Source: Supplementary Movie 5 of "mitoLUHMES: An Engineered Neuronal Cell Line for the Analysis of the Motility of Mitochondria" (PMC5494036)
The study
The authors engineered human mesencephalic LUHMES cells to express GFP and mitochondrially targeted DsRed2, differentiated them into neurons, and used live fluorescence microscopy to measure mitochondrial shape and transport in neurites, with and without the neurotoxins CCCP and 6-OHDA.

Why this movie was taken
It is part of the basic description of how mitochondria travel along neurites; no toxin treatment is mentioned for it. Single panel, orange on black: the signal is DsRed2 in mitochondria; GFP is not shown. The authors follow one small mitochondrion, about 1 µm long, which they label as moving retrograde (towards the cell soma); the side on which the soma lies is not stated. The white text and arrows were added by the authors. The printed clock runs from 351.244 to 507.675 s, about 156 s; many file frames are duplicates. A ×60 objective was used for live imaging; there is no scale bar.

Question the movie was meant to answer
How do the position and speed of a single mitochondrion in a neurite change over time?

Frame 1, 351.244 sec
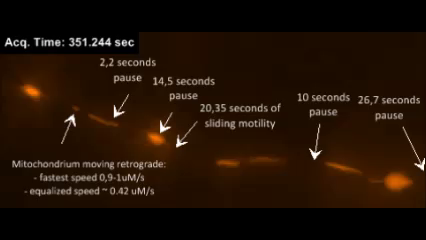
This is a stretch of neurite from a human LUHMES neuron, made visible only by its mitochondria: DsRed2 fills their matrix, so the dark intervals between them are neurite without labelled mitochondria, not breaks in it. Neurons must distribute mitochondria over long distances to supply ATP and buffer calcium locally, and return some towards the soma. From other work, mitochondria ride microtubules, with dynein typically driving retrograde travel in axons and kinesin-1, coupled through Miro and TRAK adaptors, driving anterograde travel. Opposing motors, anchoring proteins such as syntaphilin and local calcium can slow or stop them, so transport is usually saltatory.

At the start, the mitochondria lie in single file, tracing the neurite's course. They range from thin rods aligned with its axis to compact bright bodies and one large rounded mass with a thin process, which may be a swollen mitochondrion or a cluster in a varicosity. The followed mitochondrion is the small, faint dot between a bright body and a thin rod. The authors' marks place its coming stops along this row, some beside resident mitochondria and others in empty stretches, and give a peak speed of 0.9–1 µm/s against an average near 0.42. A single frame cannot yet show which mitochondria are moving or stationary.

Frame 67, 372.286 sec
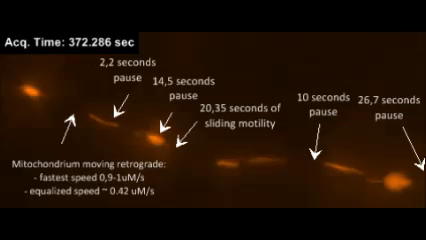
The small mitochondrion is travelling along a neurite whose other labelled mitochondria stay put. It leaves at once, at roughly 0.8–1 µm/s if its body is about 1 µm long, and merges optically with the thin rod within about 3 s. A bright thickening then travels along the rod at nearly the approach speed and reaches its far end by about 358 s, so lying beside a resident does not in itself slow it. There it stops: the far end stays fuller until about 366 s, then thins again as a faint spot steps out and crosses the gap at about 0.5 µm/s, close to the next bright body by 372 s. The stop lasts about 8 s here, longer than the 2.2 s the authors mark, although the overlap could hide creeping.

Since the authors call this run retrograde, the soma should lie on the side of the large rounded mass. Dynein is the probable motor, and a temporary tether or motor detachment at the rod's end could explain the stop. The rod keeps its place and length, so passing alongside is likelier than lasting fusion; brief fusion cannot be excluded. The residents' immobility suggests docking, and makes drift of the whole neurite an unlikely explanation.

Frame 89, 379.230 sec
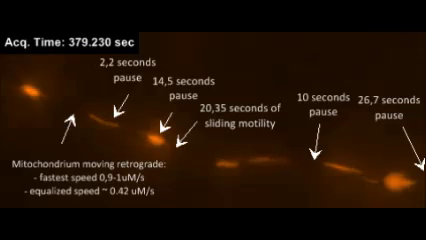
The small mitochondrion has reached the next bright resident and stopped, or nearly so. It is still a faint spot on the near side of that body at about 373 s. By 374 s it has merged with it, and nothing emerges on the far side through 379 s. This matches the start of the authors' 14.5 s pause. The merged signal cannot show whether it is fully still or creeping past.

Several causes could stall it here: motors letting go of the microtubule, physical obstruction by the resident, or anchoring, perhaps after a local calcium rise. DsRed2 cannot distinguish them. The resident does not clearly enlarge or shift, so there is no evidence of lasting fusion.

At the large rounded mass, a second event begins in the last second or so. The thin process, unchanged until about 378 s, pulls free of the mass and lines up with the tip of the longer rod, while the taper on the opposite side starts to lengthen. The two ends are thus probably moving apart, one away from the presumed soma and one toward it. Either one tubule running past the mass has divided, or two mitochondria that overlapped there are leaving together.

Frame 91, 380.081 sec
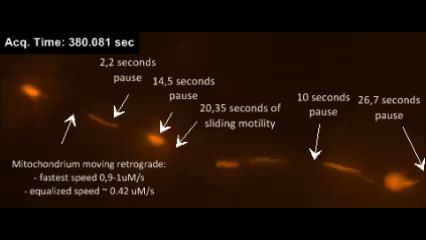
The thin mitochondrion beside the large rounded mass is moving off anterograde, if the authors' direction for the followed organelle is right. In 0.85 s its trailing end draws back from the mass by about 1 µm while its front lies against the tip of the longer rod, so the strand behaves as a separate travelling body and not as a fixed process. Over the same moment the taper on the other side of the mass pushes further out, by about half a micrometre. Opposite movements starting together fit a tubule that has just divided and whose parts are pulled by opposing motors, or two overlapping mitochondria released together. No cut is resolved, so fission itself is not shown, and a step this short could include some flexing.

The small followed mitochondrion is still paused, about 6 s after it merged with the bright resident: that body keeps its place and outline, and no faint spot has emerged beyond it. A stop this long suggests sustained loss of net motor force or a temporary tether, though the overlap would hide slow creeping.

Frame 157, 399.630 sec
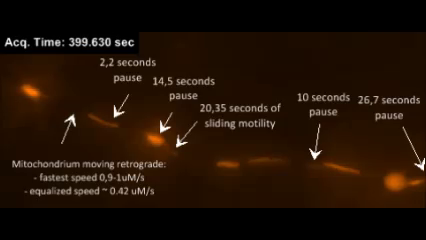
The thin strand travels anterograde, if the authors' direction is right, while the slender rod on the other side of the mass advances the opposite way. The strand's trailing end runs from the mass to the longer rod at about 1 µm/s and by about 383 s has merged with that rod, whose end looks thicker. From about 390–394 s a faint, broad signal emerges at the rod's other end and creeps toward the 10 s mark. This is probably the same organelle, having passed alongside, with kinesin-1 the likely motor. The rod keeps its place, which argues against lasting fusion. The taper beside the mass becomes a slender rod that partly separates, moving quickly until about 383 s and then slowly. The paired, opposite departures suggest a divided tubule or two overlapping mitochondria parting, not one body sliding through the mass.

The small followed mitochondrion has started again, but slowly. It stays hidden against the bright resident until about 393 s, then a faint signal emerges on the far side, and by 399.6 s it lies just beyond, near the mark for 20.35 s of sliding. It was hidden for longer than the 14.5 s pause, which fits creeping alongside. In zebrafish sensory axons, stationary mitochondria act as roadblocks that put passing ones into a slow state (PMC6579510); that could apply here.

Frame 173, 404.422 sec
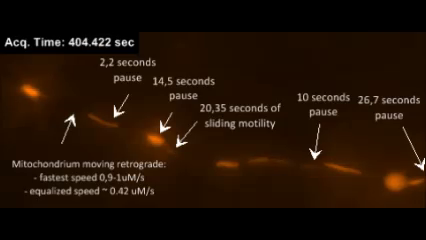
The small mitochondrion makes no net progress over these 5 s, and probably slips back. Its faint signal stays just beyond the bright resident, and at about 402–403 s it draws toward the resident by roughly half its length before holding still. A small reversal fits what the authors call sliding: brief engagement of opposing motors, or recoil on an elastic tether, would each produce it. The signal is dim, so the size of the slip is only an estimate. The dark neurite ahead holds no labelled mitochondrion to block it, though unlabelled organelles or a lingering contact with the resident could still hold it.

The faint anterograde mitochondrion continues to emerge from the longer rod, its front creeping past the 10 s mark at a few tenths of a micrometre per second while its rear still overlaps the rod. Two organelles in different parts of the neurite are therefore both moving slowly, in opposite directions overall, past residents that hold their places.

The slender rod beside the rounded mass has stopped advancing noticeably, so its movement also looks intermittent.

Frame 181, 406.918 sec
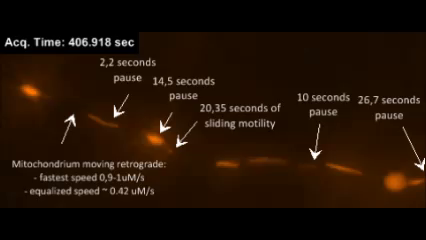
The small mitochondrion is still held in its slow phase: its faint signal stays just beyond the bright resident, with no clear advance into the dark neurite ahead. At the authors' average speed, 2.5 s would have carried it about one body length, and at peak speed more than two, so the lack of a visible shift means it is nearly stalled. Its spot looks more distinct from the resident at the end, but the whole image sharpens at that moment, so this is not good evidence of a step. A hold this long suggests a sustained restraint, such as weak motor engagement or a local tether, rather than a brief motor slip.

Meanwhile the anterograde mitochondrion is freeing itself from the longer rod. Its faint, elongated body now lies mostly beneath the 10 s mark, and the signal where it overlapped the rod's near end falls as its rear leaves. One organelle advancing while another stalls points to control on each organelle or locally. The residents, including the slender rod beside the rounded mass, keep their places, so nothing here points to a shift of the whole neurite.

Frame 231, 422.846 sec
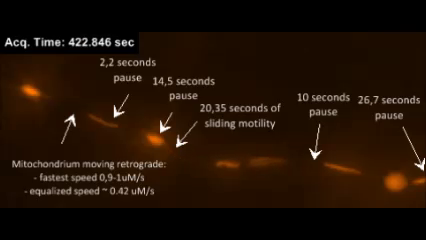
The two travelling mitochondria now approach each other along the same neurite. The faint, elongated anterograde organelle clears the longer rod, advances at a few tenths of a micrometre per second, meets the nearer of the two middle rods by about 410–412 s and overlaps it by 417 s; that rod's thicker, brighter part then shifts toward its other end. This suggests passage alongside, probably driven by kinesin-1, though fusion is not excluded.

The followed mitochondrion ends its slow phase. It is still held beside the bright resident until about 411 s, creeps forward, and from about 415.5 s breaks away as a distinct faint spot that crosses the empty stretch at about 0.8 µm/s, reaching the short rod at about 421 s, where it is lost in the overlap. Release at about 415 s comes some 22 s after it emerged from the resident, close to the authors' 20.35 s of sliding. The switch from near stall to full speed within a second or two looks more like loss of a tether or renewed dynein engagement than gradual recruitment of motors.

The slender rod beside the rounded mass also advances again, widening the gap behind it and supporting a separate, intermittently moving mitochondrion.

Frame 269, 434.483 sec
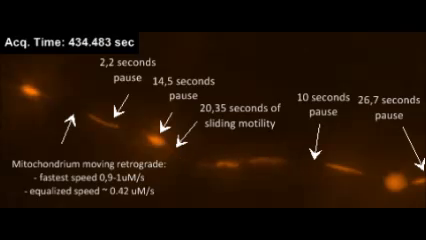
The two travellers very probably pass each other here, among the two middle rods. The anterograde mitochondrion reaches the gap between the rods at about 424–427 s, where a thick signal briefly bridges them, then overlaps the short rod. Its front emerges beyond at about 432–433 s and reaches into the empty stretch by 434.5 s. The short rod keeps its place and outline, so passage alongside is likelier than stretching or fusion, although a thin tubule drawn out from it could look the same.

The followed mitochondrion entered the same stretch from the opposite side as the interval began and is hidden against the rods throughout. The weak haze beside the bright resident is that body's own glow, since the followed organelle was seen to leave it. Its exact path is not visible, but opposing traffic in one narrow neurite implies that the two ran on different tracks or sides, or exchanged places at the rods. Neither traveller appears to be stopped for long by the encounter.

The slender rod beside the rounded mass has paused again.

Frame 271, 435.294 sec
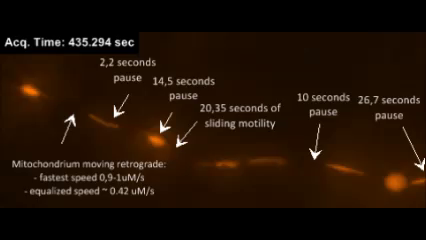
The neurite's traffic hardly changes over these 0.8 s, which is too short for a mitochondrion at the authors' average speed to cover even half a micrometre. The faint extension from the short rod still reaches into the empty stretch, with at most a slight advance of its tip and no gap opening behind it. Its persistence makes a passing flicker unlikely, but the unbroken link leaves both readings open: an anterograde mitochondrion still overlapping the rod, or a tubule drawn out from it.

The followed mitochondrion is probably at the far end of the second middle rod, which looks fuller at the side facing the 10 s mark. That is where it should be if it kept running at about 0.7 µm/s since it reached the short rod. The image sharpens between these two frames, so the fuller end alone is weak evidence. The haze beyond the bright resident is probably that body's glow.

The slender rod beside the mass has not clearly moved, so its pause continues. The other residents remain near their places, consistent with docking.

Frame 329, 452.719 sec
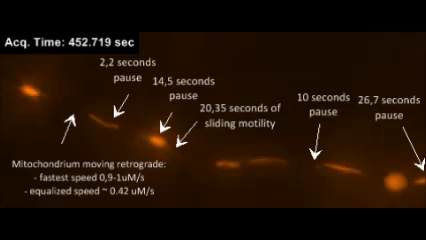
The small mitochondrion shows another cycle of running, pausing and restarting. It leaves the far end of the second middle rod at about 436 s, runs at about 0.9 µm/s, reaches the 10 s mark by about 440 s and stays there through about 451 s. By 452.7 s it is approaching the near end of the longer rod. This matches the authors' 10 s pause. From the short rod to this stop it averaged about 0.7 µm/s, so it passed two residents without a long halt, yet stopped in neurite without a labelled mitochondrion alongside. Crowding by mitochondria is therefore not needed to stop it; motor disengagement or a local tether could do so.

The anterograde mitochondrion hardly advances at first, then separates from the short rod by about 442 s, leaving a gap. It meets the bright resident at about 445 s as a faint oblong body on its near side and is merged with it by 450 s. The short rod keeps its length, which favours a separate mitochondrion over a drawn-out tubule.

The longer rod drifts slightly anterograde, by about 0.3 µm, so its docking may be loose. The slender rod beyond the mass shows at most a small advance.

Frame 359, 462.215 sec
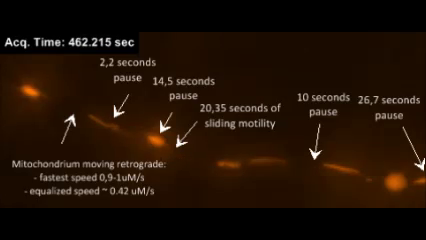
The neurite carries both travelling mitochondria past residents that stay essentially in place. The followed mitochondrion is hidden against the longer rod for most of the interval, appears at its far tip by about 460.6 s, and stands clear as a faint spot before the large rounded mass at 462.2 s. The rod keeps its length and the spot separates from it, so passage alongside is again likelier than lasting fusion. Dynein has probably re-engaged after the 10 s pause.

The anterograde mitochondrion can be traced again: it begins to emerge beyond the bright resident at about 454 s, is midway across the next gap by 460.6 s, and reaches the thin rod by 462.2 s, where the rod's near end looks fuller. Its exit is gradual, possibly because it is elongated or still held back by the resident.

The longer rod and bright resident may shift slightly anterograde, too little to show transport. The slender rod beyond the mass remains paused.

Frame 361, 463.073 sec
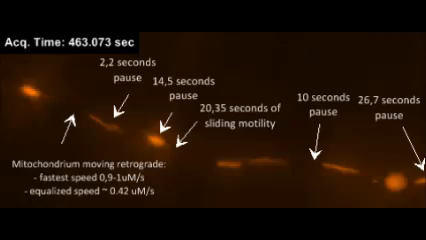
The followed mitochondrion is in a fast run. Its faint spot advances about one body length in 0.86 s through the gap between the longer rod and the large rounded mass, and now lies just short of the mass. Taking its length as 1 µm, that is roughly 1 µm/s, close to the authors' peak and well above their average. Its brisk movement so soon after clearing the rod suggests that its motors, probably dynein, are now pulling with little opposition. The low average therefore seems to come more from pauses and slow phases than from a low running speed, although one short step gives only a rough estimate.

The anterograde mitochondrion remains merged with the near end of the thin rod, which still looks fuller, so its progress cannot be measured. The residents show no convincing displacement beyond small fluctuations, which makes drift of the neurite an unlikely explanation for the run.

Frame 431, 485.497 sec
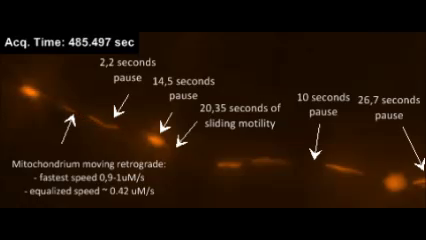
The anterograde mitochondrion passes the thin rod and leaves it behind, giving the clearest evidence yet that these organelles slip past each other. Its thin body thickens the rod until about 466 s, lies alongside as a second strand by 470 s, and emerges from the far end by 474 s. A gap opens by 481 s, and it then continues toward the next bright body. The rod keeps its place and length, so stable fusion is unlikely. It pauses little beside this resident, so contact alone need not stall transport.

The followed mitochondrion also passes a resident. It vanishes against the large rounded mass by 466 s, and at about 471 s a small spot appears in the gap on the far side; by 474 s a second, fainter strand lies along the slender rod there and stays. It has probably crossed the mass in about 6 s, at about half its running speed, and stopped beside the slender rod, where the authors mark the 26.7 s pause. The image edge and the overlap limit certainty.

The longer rod shifts retrograde by about 0.4 µm between 464 and 474 s and then returns by about 477 s, while the mass and bright resident stay put. This suggests an elastic tether or briefly engaged motors.

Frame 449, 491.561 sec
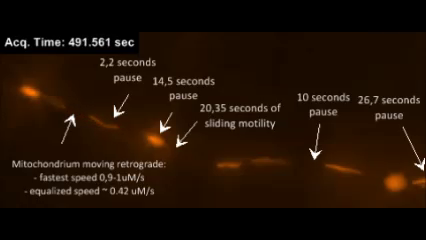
The anterograde mitochondrion slows after leaving the thin rod, then picks up again. For the first 3 s or so its faint, drawn-out signal creeps forward near the followed organelle's starting point. By 491.6 s its trailing end has clearly left that point, widening the gap to the thin rod, while its front approaches the next bright body. This slow phase occurs in neurite with no labelled mitochondrion alongside, so, as with the 10 s pause, crowding by mitochondria is not needed to explain it. Fluctuating kinesin engagement, opposing dynein or a transient tether could each do so.

The slender rod beyond the large rounded mass remains fuller and partly doubled, with little displacement. That fits the followed mitochondrion resting beside it during the authors' 26.7 s pause, although overlap and the image edge prevent secure identification. While one traveller advances, the other probably stays stopped, so transport appears to be controlled locally or on each organelle rather than along the whole neurite. The other residents show no convincing transport.

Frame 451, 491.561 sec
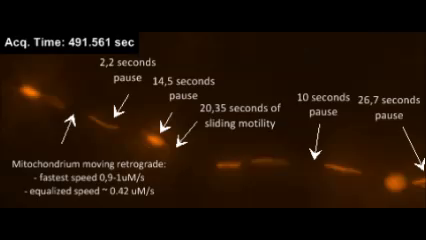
The neurite shows no new transport here. The clock stays at 491.561 s, so these are almost certainly two copies of one acquisition, and they cannot extend the measured pause or give a speed for either traveller. The anterograde mitochondrion still lies between the thin rod and the next bright body, with the same gap behind it, and the residents keep their places.

The slender rod beyond the large rounded mass looks more forked than before, and the thin rod's texture differs slightly. With no time elapsed, these differences are probably compression and are not evidence of branching, fission or separation. The followed mitochondrion may still be resting beside the slender rod, as the authors' 26.7 s pause suggests, but its identity there remains unresolved. A later frame showing a distinct body leaving the slender rod, while that rod keeps its length, would favour a stop alongside it over lasting fusion.

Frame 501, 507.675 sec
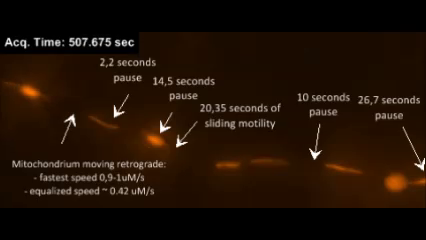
The anterograde mitochondrion is slowly passing the last bright resident. Its trailing end shortens steadily against that body from 491.6 to about 505 s, and by 507.7 s a thin strand emerges on the far side while a faint remnant of the tail persists behind. The resident keeps its place and outline, so an elongated organelle sliding alongside, probably pulled by kinesin-1, is likelier than absorption by fusion. A tubule extending from a briefly fused pair would look similar, and the movie ends before the strand separates.

Beyond the large rounded mass, the doubled signal resolves between about 497 and 503 s into one slender rod with a finer tip toward the mass. This fits the followed mitochondrion leaving its 26.7 s pause and continuing out of view, but no separate body is seen departing, so realignment with the rod, fusion or a focus change remains possible. The other residents stay put, so transport remains selective: individual mitochondria travel while docked neighbours hold their positions.

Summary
This LUHMES neurite keeps most labelled mitochondria docked while a few travel past them, combining stable local supply with redistribution. The followed mitochondrion runs along the thin rod, stops at its far end (about 358–366 s), merges with a bright resident by 374 s and reappears beyond it at 393 s. It slides there, probably slipping back once, until about 415 s. It then crosses to the middle rods (415–421 s), emerges past them at about 436 s, pauses from 440 to 451 s, and runs past the longer rod to the large rounded mass (465 s). A spot beyond the mass at 471 s suggests it passed and stopped there.

A second, elongated mitochondrion travels oppositely. It probably begins as the thin strand that leaves the mass at 379 s, passes the longer rod, meets the followed organelle among the middle rods at about 426 s, and reaches the last bright resident by the end. If the authors' direction is right, it is anterograde. As it left, a slender rod moved out from the other side of the mass. Dynein and kinesin-1 are the probable motors, though DsRed2 shows neither motors nor tethers. The unmoved neighbours indicate control per organelle or locally, rather than neurite drift.

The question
The followed mitochondrion advances in one net direction, but intermittently. It covers about 45 body lengths between 351 and 463 s; if it is 1 µm long, that averages about 0.4 µm/s, near the authors' 0.42. Runs in open neurite are mostly about 0.8–1 µm/s. About half of the first 120 s is spent stopped, hidden beside the bright resident or sliding, so average speed depends mainly on that time and less on running speed.

The movie answers the question largely. The start, the slow phase, the 10 s pause and the runs are clear. The stop at the thin rod looks nearer 8 s than the marked 2.2 s. Overlap hides the 14.5 s pause and the path past the middle rods, and the 26.7 s pause lies at the image edge. Retrograde direction rests on the authors' label.

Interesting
1. Travellers slip past residents and each other, most clearly at the thin rod (466–481 s), which keeps its place and length. Separate microtubule tracks could permit this. I am fairly confident of passage, but brief fusion remains possible: in fly axons, bleached stationary mitochondria regain signal abruptly when a mover passes (PMC4705540). Photoactivating matrix label in one traveller would show whether contents transfer.

2. The followed organelle stalls at the thin rod's end and the bright resident, and also in neurite without a labelled neighbour, yet passes the middle and longer rods at about 0.7–0.8 µm/s. In zebrafish axons stationary mitochondria act as roadblocks that slow passing ones (PMC6579510), so residents may contribute, but they are neither sufficient nor required. In reconstituted transport, TRAK keeps kinesin-1 off dynein-driven cargo and syntaphilin stalls both motors (PMC10011603), which makes tethering worth testing beside motor competition. I am confident of the pauses, not their causes. Syntaphilin knockdown with calcium imaging and labelled ER and lysosomes could test this.

3. Two thin bodies leave opposite sides of the rounded mass within about 3 s (379–382 s). This could be fission of one tubule with its parts pulled apart, or two overlapping mitochondria leaving together; I cannot choose between them. The authors' Supplementary Movie 2, apparently of the same neurite later, labels fission of a thin tubule beside a bright body, so fission is plausible here. Super-resolution imaging with Drp1 inhibition could distinguish these and show whether the mass is one swollen mitochondrion or a cluster.

